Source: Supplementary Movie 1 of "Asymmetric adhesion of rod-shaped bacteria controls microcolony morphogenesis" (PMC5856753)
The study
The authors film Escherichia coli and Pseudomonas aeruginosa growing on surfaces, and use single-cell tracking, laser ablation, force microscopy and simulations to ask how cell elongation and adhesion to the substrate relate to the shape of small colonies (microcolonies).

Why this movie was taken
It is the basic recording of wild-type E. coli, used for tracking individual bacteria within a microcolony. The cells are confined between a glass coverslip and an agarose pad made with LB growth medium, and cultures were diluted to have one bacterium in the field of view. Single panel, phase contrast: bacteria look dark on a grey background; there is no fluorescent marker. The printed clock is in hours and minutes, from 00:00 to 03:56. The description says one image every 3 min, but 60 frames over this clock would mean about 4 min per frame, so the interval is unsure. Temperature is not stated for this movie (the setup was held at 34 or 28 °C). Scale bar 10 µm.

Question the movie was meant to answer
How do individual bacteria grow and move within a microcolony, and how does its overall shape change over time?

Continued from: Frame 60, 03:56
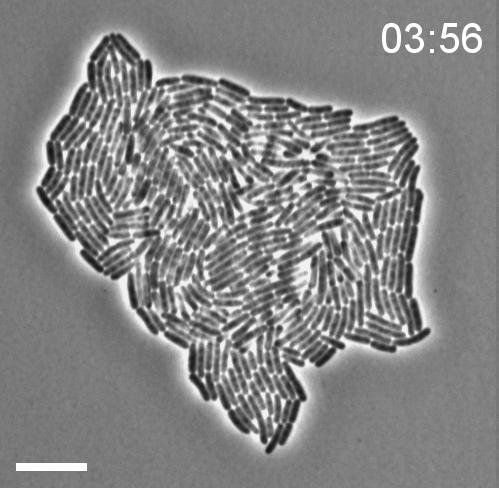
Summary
One E. coli grew into a broad, lobed clone because each rod elongates along one axis while neighbours, and probably adhesion or friction, resist its sliding. The founder divided by about 00:16, and its daughters slipped side by side by 00:20–00:32. The four-cell block bent at its fresh junctions from 00:56, by about 24° at 01:04. Near-synchronous rounds gave 8 cells by 01:16, 16 by 01:48, about 30 by 02:08, roughly 70 by 02:40 and probably over 100 by 03:00. Between rounds rods lengthened and bent; divisions supplied joints where files folded, slipped or rotated. Lobes still advanced, so any anchorage yields. A dark spot from 03:04 hinted at overlap, and by 03:20 cells crossed one another in the crowded joint between body and tail. The covered area had doubled every 25–26 min; from then it doubled in about 37 min, while crossings appeared elsewhere. By 03:56 the clone was about 63 µm long, locally aligned and probably partly two-layered, with no clear sign of growth arrest.

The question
The movie answers partly: clearly for shape, less so for mechanism. Rods elongate at nearly constant width and divide across their length, but instead of staying in a chain they slide alongside sisters, buckle at junctions and rotate in small bundles (00:16–00:32, 00:52–01:04, 02:08–02:28). The length-to-width ratio (of a fitted ellipse) goes up and down early, 5.4 before the first separation, 2.5 at 00:36 and 3.9 at 01:04, then falls to 2.0 at 02:28 and 1.3 at 03:56, though the outline stays lobed. Expansion becomes partly vertical from about 03:20. Individual tracks are secure early but ambiguous once cells overlap. This movie alone cannot separate anchored poles, friction, cell–cell attraction and pad pressure. The study's recording of its Δ4adh adhesin mutant points to adhesion: at the same area of about 240 µm², that colony has a ratio near 4 against 2 here, and it still folds and layers. This compares one colony with one.

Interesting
1. Growth accelerates and then holds steady. Covered area doubled in about 38 min over the first half hour, 27 min in the next, and 25–26 min from 01:04 to 03:16. This could be recovery after dilution or warming; the Δ4adh colony doubled in about 25 min from its first frame. Confidence is high for the change, low for its cause. If frames were really 3 min apart, all times shrink by a quarter but the ratio stays. Tracking many lineages at controlled temperature, with pre-adapted founders, would test it.

2. Overlap starts near the colony's centre, within about 0.2–0.3 of its radius, beside crosswise, wedged rods (03:00–03:20), and spreading slows at the same time. Central onset and slower spreading are usual for E. coli under agarose (PMC4208374). Clear crossings came at about 940 µm² here and near 2,000 µm² in the Δ4adh colony, so adhesion may hasten layering. Central compression and conflicting alignment coincide here and cannot be separated. Confidence is high on place and time, low on cause. Three-dimensional imaging with orientation maps across many colonies would test it.

3. Early folds may leave a lasting shape memory. The two tail lobes formed around 02:28–02:40 are still recognisable at 03:56, although their notch partly closed. Early chance buckling may therefore influence later architecture. Confidence is high for persistence here, low for generality. Replicate colonies, or early laser ablation at a fold, would test it.

